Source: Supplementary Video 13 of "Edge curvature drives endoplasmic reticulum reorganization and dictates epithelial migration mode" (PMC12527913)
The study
The authors grow sheets of epithelial cells around gaps with convex and concave edges, and ask how the cytoskeleton and organelles inside the cells relate to edge shape, to cell forces and to the way cells migrate into gaps.

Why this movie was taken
It is a controlled perturbation with light. MDCK (dog kidney epithelial) cells were transfected with mCherry-tagged photoactivatable Rac1 (PA-Rac1, magenta), a light-switchable small GTPase that regulates actin assembly, used here to drive protrusion. Magenta marks the cells carrying the construct. Microtubules are labelled with SiR-tubulin (yellow). A region about 5 µm across is irradiated with a 445 nm laser in repeated cycles of activation and imaging. The first frame is before photoactivation. The caption says a yellow outline marks the activated region; it is not clearly identifiable in the two frames checked. Single-panel confocal movie, 26 frames; the printed clock runs from 0 to 12 min. Scale bar 10 µm.

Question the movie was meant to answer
Does the arrangement of microtubules change when Rac1 is activated locally, and how does the activated region compare with places that were not activated?

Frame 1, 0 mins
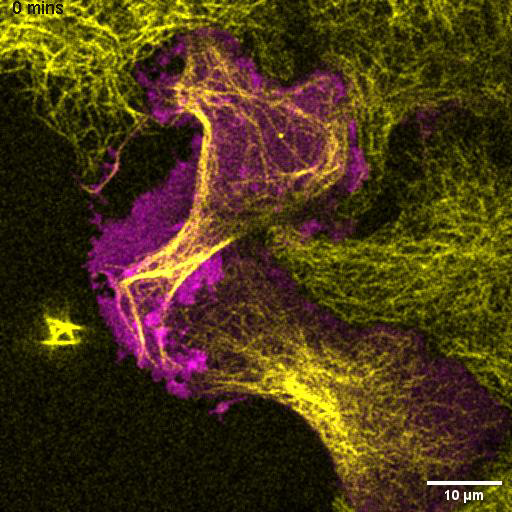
This epithelial sheet borders a cell-free gap, and cells at such edges advance by coupling actin-driven protrusion to microtubules that guide traffic and polarity. In PA-Rac1, a light-sensitive LOV domain blocks Rac1 from its effectors. Blue light relieves the block, and the domain re-closes in the dark, hence the repeated pulses. From other work, active Rac1 drives branched actin assembly through WAVE and Arp2/3, and can also promote microtubule growth into protrusions. The experiment asks whether a local Rac1 pulse is enough to rearrange microtubules there and not elsewhere. Actin is unlabelled, so its part must be inferred.

Before activation, the PA-Rac1 cell at the gap is already polarised and spread. Its microtubules are gathered into thick bundles that run through a narrow waist and splay toward the free edge, while a broad, thin lamella beside them carries PA-Rac1 but almost no SiR-tubulin. Actin flow or contractile bundles probably confine the microtubules behind that zone. The expressing cell below has a finer mesh, densest near its inward-curving free edge, and non-expressing neighbours also keep meshworks. Bundling is therefore not shared by every construct-bearing cell. The nearly empty lamella offers a clear place to detect microtubule entry, though the irradiated spot cannot be identified here.

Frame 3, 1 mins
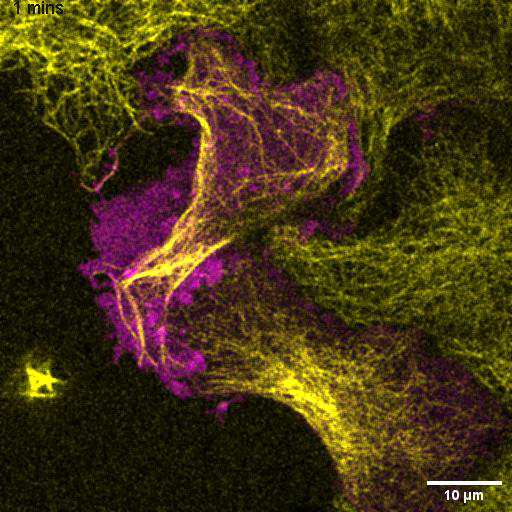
Within the first minute the cell extends its lamella while its microtubule cable largely holds. The activation outline, shown briefly just after the start, is centred on the compact cable along the inward-curving edge, between the waist and the cell body. Its rim reaches the start of the waist, and it takes in only the innermost part of the lamella. By the scale bar it is about 13 µm across, wider than the stated 5 µm, so the exact dose area is uncertain.

The lamella's gap-facing corner, roughly 8 µm outside the outline, has advanced 2–3 µm along the concave edge and still contains almost no SiR-tubulin. Rac1 activated at the cable and diffusing outward could drive branched actin assembly there, but the lamella may have been advancing anyway. Actin-based protrusion can evidently run ahead of microtubule entry.

The cable stays continuous but is slightly broader and less sharp where it leaves the outline toward the waist, perhaps the first loosening; one minute cannot separate this from focus or ordinary turnover. Farther along the free edge, a small projection lengthens while the adjacent margin becomes more ragged. The finer mesh in the expressing cell below is essentially unchanged.

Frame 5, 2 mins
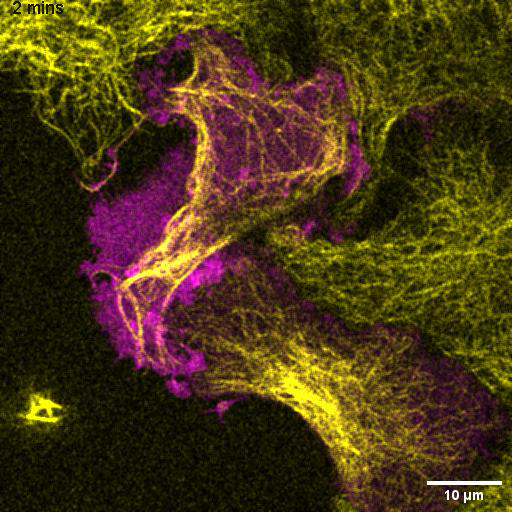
The cable is now clearly coming apart at the waist-side rim of the activated zone, so the loosening suspected a minute ago looks real. There the compact SiR-tubulin cable has separated into several strands, and the outermost bow roughly 1–2 µm into the base of the lamella; small bulges also appear inside the zone, while its far end stays compact. The strands remain continuous and SiR-tubulin in the zone does not fall, which suggests unbundling and bending more than wholesale disassembly. Rac1 probably weakens the contractile actin that held them against the edge, letting them spread, though new growth could contribute.

The lamella meanwhile creeps about 3 µm up along this concave edge, filling the corner beside the cable, while its outermost part still lacks microtubules. Protrusion therefore continues ahead of microtubule entry.

Farther along the gap, the ragged margin fills in and the two thin bundles bow apart while still meeting at their ends, so remodelling is not strictly confined to the target. On the opposite side of the cell a small cleft is opening from its neighbours, but the microtubules there keep their overall arrangement, as does the expressing cell below, arguing against general microtubule loosening.

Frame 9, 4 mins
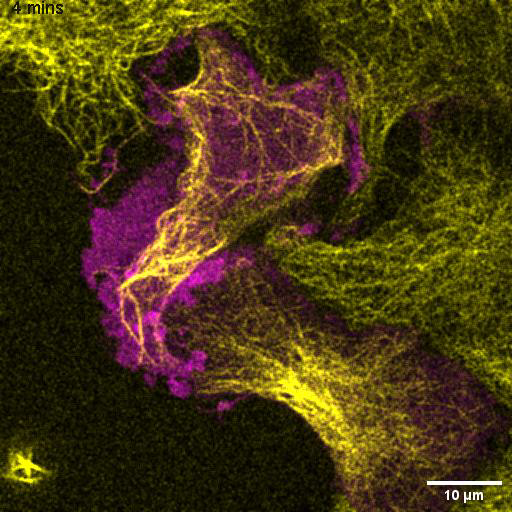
The activated cell is now converting its edge cable into a loose mesh. Strands near the waist that still ran roughly parallel at 2 minutes have become wavy and crossed, bulging another 1–2 µm into the lamella's base. The middle of the activated zone has followed: the cable there, compact at first, now undulates and bows toward the gap. Loosening thus began near the zone's waist-side rim and then involved most of its length, perhaps because tension or crosslinking differs along the cable. In MDCK sheets, concave edges assemble contractile actin cables (PMC10482382), so buckled yet continuous microtubules fit a loss of that constraint or tension, probably through Rac1 opposing RhoA–myosin contractility. SiR-tubulin in the zone has risen while neighbours stay nearly level, so inward sliding or new growth could add to this.

The lamella slowly fills the concave corner, but its outer front has nearly stalled and stays almost microtubule-free, so microtubules are spreading behind protrusion rather than leading it. The far end of the cell shows no such loosening: its two thin bundles persist while the margin turns lobed and slightly recedes. On the opposite side, the cleft widens and the cell's microtubules sharpen along its new concave rim, perhaps showing retained or redistributed tension. The expressing cell below keeps its general layout, supporting a local response.

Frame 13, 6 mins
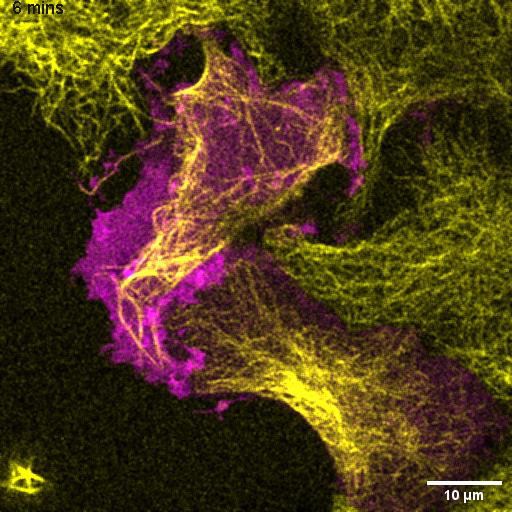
The activated cell has settled into its loosened state and keeps protruding, so the response looks sustained rather than a brief jolt. Microtubules near the waist stay wavy and crossed, one still looping into the lamella's base, and the cable through the middle of the activated zone now frays into a fuzzier band. SiR-tubulin in the zone is about 1.4 times its starting level relative to neighbours, so the cable is spreading, sliding in or growing rather than being lost. Strands along the opposite side of the waist remain straight, so unbundling is still partial.

Early in this interval the lamella closes a small notch that had separated it from the cell's far end. It then fills more of the concave corner, and its front, which had nearly stalled, pushes out ragged points by about 1 µm. Most of it still lacks SiR-tubulin; the only strand near its outer corner was there before activation. At the far end, rounded lobes give way to jagged sheets, perhaps a switch from blebbing to Arp2/3-driven ruffling as active Rac1 spreads.

Away from the target, the cell's other concave edges keep compact, even sharper microtubule arcs, and the expressing cell below holds its layout. This internal comparison strengthens the case that loosening is local.

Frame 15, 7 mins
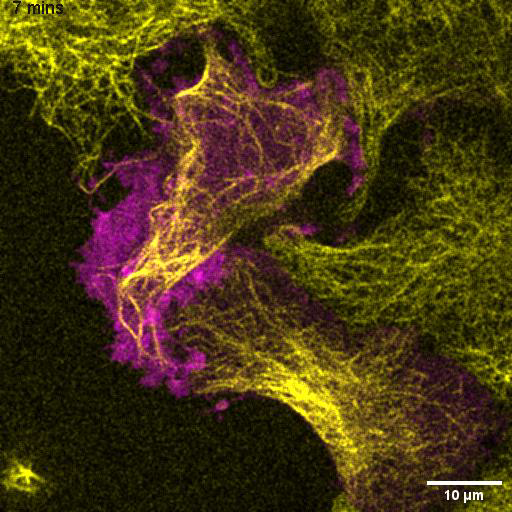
The activated cell is now pushing its lamella along the concave edge toward a thin strand that spans the corner. Mostly late in this interval, the lamella advances roughly 2–3 µm, reaches part of the strand and shrinks the opening behind it. This fits Rac1-driven branched actin growth using the strand as an anchor, though actin is unlabelled. The new lamella still carries almost no SiR-tubulin, so protrusion continues ahead of microtubule entry.

At the waist, the thick band that still crossed the mesh splits into finer, interwoven strands, so unbundling continues. Its straight opposite-side strand survives but looks thinner. Deeper in the cell body, some previously straight microtubules now curve, and the two far-end bundles bend more sharply, suggesting that slack or active Rac1 is spreading beyond the target.

The compact arc at the cell's other concave edge and the dense edge band in the expressing cell below both persist. The response is therefore strongest near activation, but not sharply confined to it.

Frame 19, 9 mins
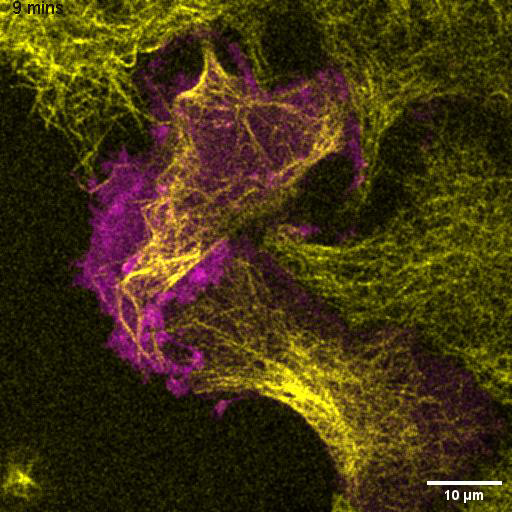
The activated cell now fills most of the concave corner with lamella, and a microtubule strand enters it for the first time. Early in this interval PA-Rac1-bearing lamella closes much of the opening behind the spanning strand, and short spikes then poke past it. Its gap-facing front hardly advances, so growth continues mainly where the strand and neighbour may offer anchorage.

Just after 7 minutes a thin SiR-tubulin strand projects from the corner of the loosened mesh and reaches about 2 µm into the lamella by 8 minutes, staying through 9 minutes; the rest of the lamella is almost bare. From other work, active Rac1 promotes microtubule growth into lamellipodia through stathmin and CLASP (PMC3404095), but sliding could also place it there. Behind it, the cable through the activated zone loses its remaining compact core and becomes a diffuse mesh, while the loop at the lamella's base becomes kinked. Unbundling remains incomplete, because a thick oblique bundle and the straight opposite-side strand persist through the waist.

At the far end, the two bundles remain while the margin becomes a thin curved rim around an opening. On the cell's opposite side the cleft keeps widening and microtubules stay gathered along its concave rim; another concave edge keeps its arc, though its tip now fans out. With the expressing cell below retaining its edge band, the strongest loosening is still near activation.

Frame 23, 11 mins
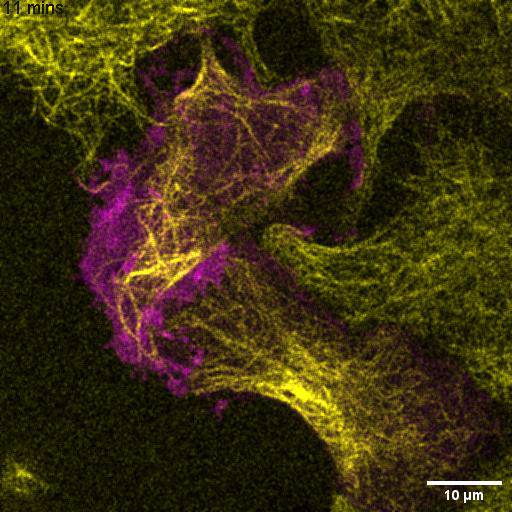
The activated cell is now holding its loosened state and reworking its new lamella more than extending it. Lamella area has levelled off: near the spanning strand the recently filled sheet thins and folds into ragged ruffles, a PA-Rac1-rich ridge forms within it, and the gap-facing points blunt and draw back slightly, by about 0.5 µm. Rac1-driven actin assembly is probably now roughly balanced by retrograde flow and retraction. The spanning strand, straight while the lamella was reaching it, turns wavy, suggesting it has lost tension or is being pushed and carried by the folding sheet.

Microtubule entry persists: the thin SiR-tubulin strand that came in earlier extends to about 3–4 µm beyond the mesh by 10 minutes and remains faintly visible. It could have grown there or been carried by sliding; either way, entry lags protrusion and is sparse.

At the waist, wavy, crossed strands enclose wider spaces, but the thick oblique bundle survives, so unbundling remains incomplete. By contrast, microtubules along the cell's cleft-facing concave rim stay gathered. The expressing cell below keeps its edge band, so loosening is still strongest around the activated zone.

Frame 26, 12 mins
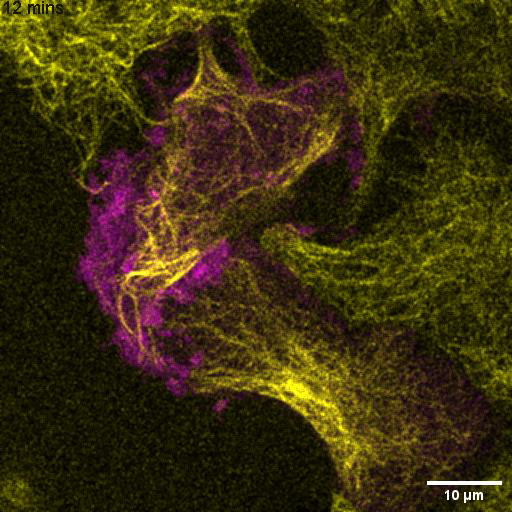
The activated cell ends the movie with its microtubules still loosened and little net protrusion, so the remodelling outlasts the main phase of lamella growth. The activated zone shows no re-bundling: its edge holds a sparse, wavy mesh as dispersed as it was at 9 minutes. The strands look fainter, but SiR-tubulin also fades in untouched cells, so dimming here is weak evidence for depolymerisation. The thick oblique bundle and the straight strand beside it still stand out as two diverging arms, so some bundles resist dispersal, probably through crosslinking or remaining actin constraint.

The lamella's front is nearly stationary and its interior patchier, with only the faint earlier strand and no clear new microtubule entry. The wavy spanning strand is now largely lost from view except its hooked end near the neighbour. At the far end, PA-Rac1-bearing membrane partly breaks into the opening, while the two bowed bundles persist.

The activated cell's other concave edges keep their arcs, including the rim of the wide cleft on its opposite side, and the expressing cell below keeps its edge band. This supports local Rac1-linked unbundling, though one cell without a dark or reversal control cannot separate Rac1's direct effects from changes in shape and tension.

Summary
Cells at a gap advance by coupling actin-driven protrusion to microtubules that guide traffic and polarity. Light-activated Rac1 is known to drive branched actin assembly, though actin is unlabelled here. At 0 min the PA-Rac1 cell held a compact SiR-tubulin cable along its inward-curving edge, beside a lamella nearly empty of microtubules; the activation outline is centred on this cable. By 2 min the cable had split near the zone's waist-side rim into strands bowing into the lamella's base. By 4–6 min the strands were wavy and crossed, and loosening involved most of the activated stretch, where SiR-tubulin had risen to about 1.4 times its start relative to neighbours. From just after 7 min a sparse strand entered the lamella. By 9 min the cable was a diffuse mesh, while the lamella had filled most of the concave corner. By 12 min net protrusion had slowed and the microtubules stayed loosened. Continuous, buckled strands and the lack of early signal loss suggest that Rac1 released actin constraint or tension, probably with some growth or sliding. A thick oblique bundle persisted at the waist, as did microtubule bands at other concave edges.

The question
Yes, microtubule arrangement changed after local Rac1 activation: a compact edge cable became a loose, wavy mesh. In the outlined zone, the brightest 5% of the area held about 25% of the SiR-tubulin signal at the start, 20% at 2 min, 17% at 6 min and 15% from 9 to 12 min. Elsewhere the trend was flat or opposite: the same cell's arcs at other concave edges became more concentrated, and the expressing cell below kept its dense edge band, so the strongest loosening was near activation. The movie answers the question partly. It supports a local response, but bending and remodelling also appeared beyond the target, the visible outline is about 13 µm wide rather than 5 µm, and there is only one activated cell, with no light-only or recovery control. Direct Rac1 effects cannot be separated from shape or tension changes.

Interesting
1. The activated cell withdraws from neighbours as its front protrudes. From about 2 min to the end a cleft opens on the side opposite the target, its edge there retreating roughly 3–4 µm, and microtubules gather along the new concave rim while those at the activated concave edge disperse. This could reflect front–rear tension coupling or limited membrane supply, and suggests that a concave free edge favours bundling unless Rac1 is active. I am fairly sure of the widening, unsure of the cause. Traction and junction-tension imaging, with unactivated expressing cells as controls, would test it.

2. The oblique waist bundle survives while neighbouring strands disperse (6–12 min). It lies mostly outside the outline, so a lower Rac1 dose could explain it; crosslinked or acetylated microtubules could also resist loosening. Persistence is clear, mechanism speculative. Moving the activation spot onto this bundle, and staining for acetylation afterwards, would test it.

3. The lamella fills much of the corner with few microtubules, and entry appears late (from about 7 min, reaching 3–4 µm by 10 min). Retrograde actin flow may exclude them. The lag is fairly secure, although dim single microtubules could be missed. Imaging EB3 and actin together, then lowering flow with Arp2/3 or myosin inhibition, would distinguish growth from sliding.

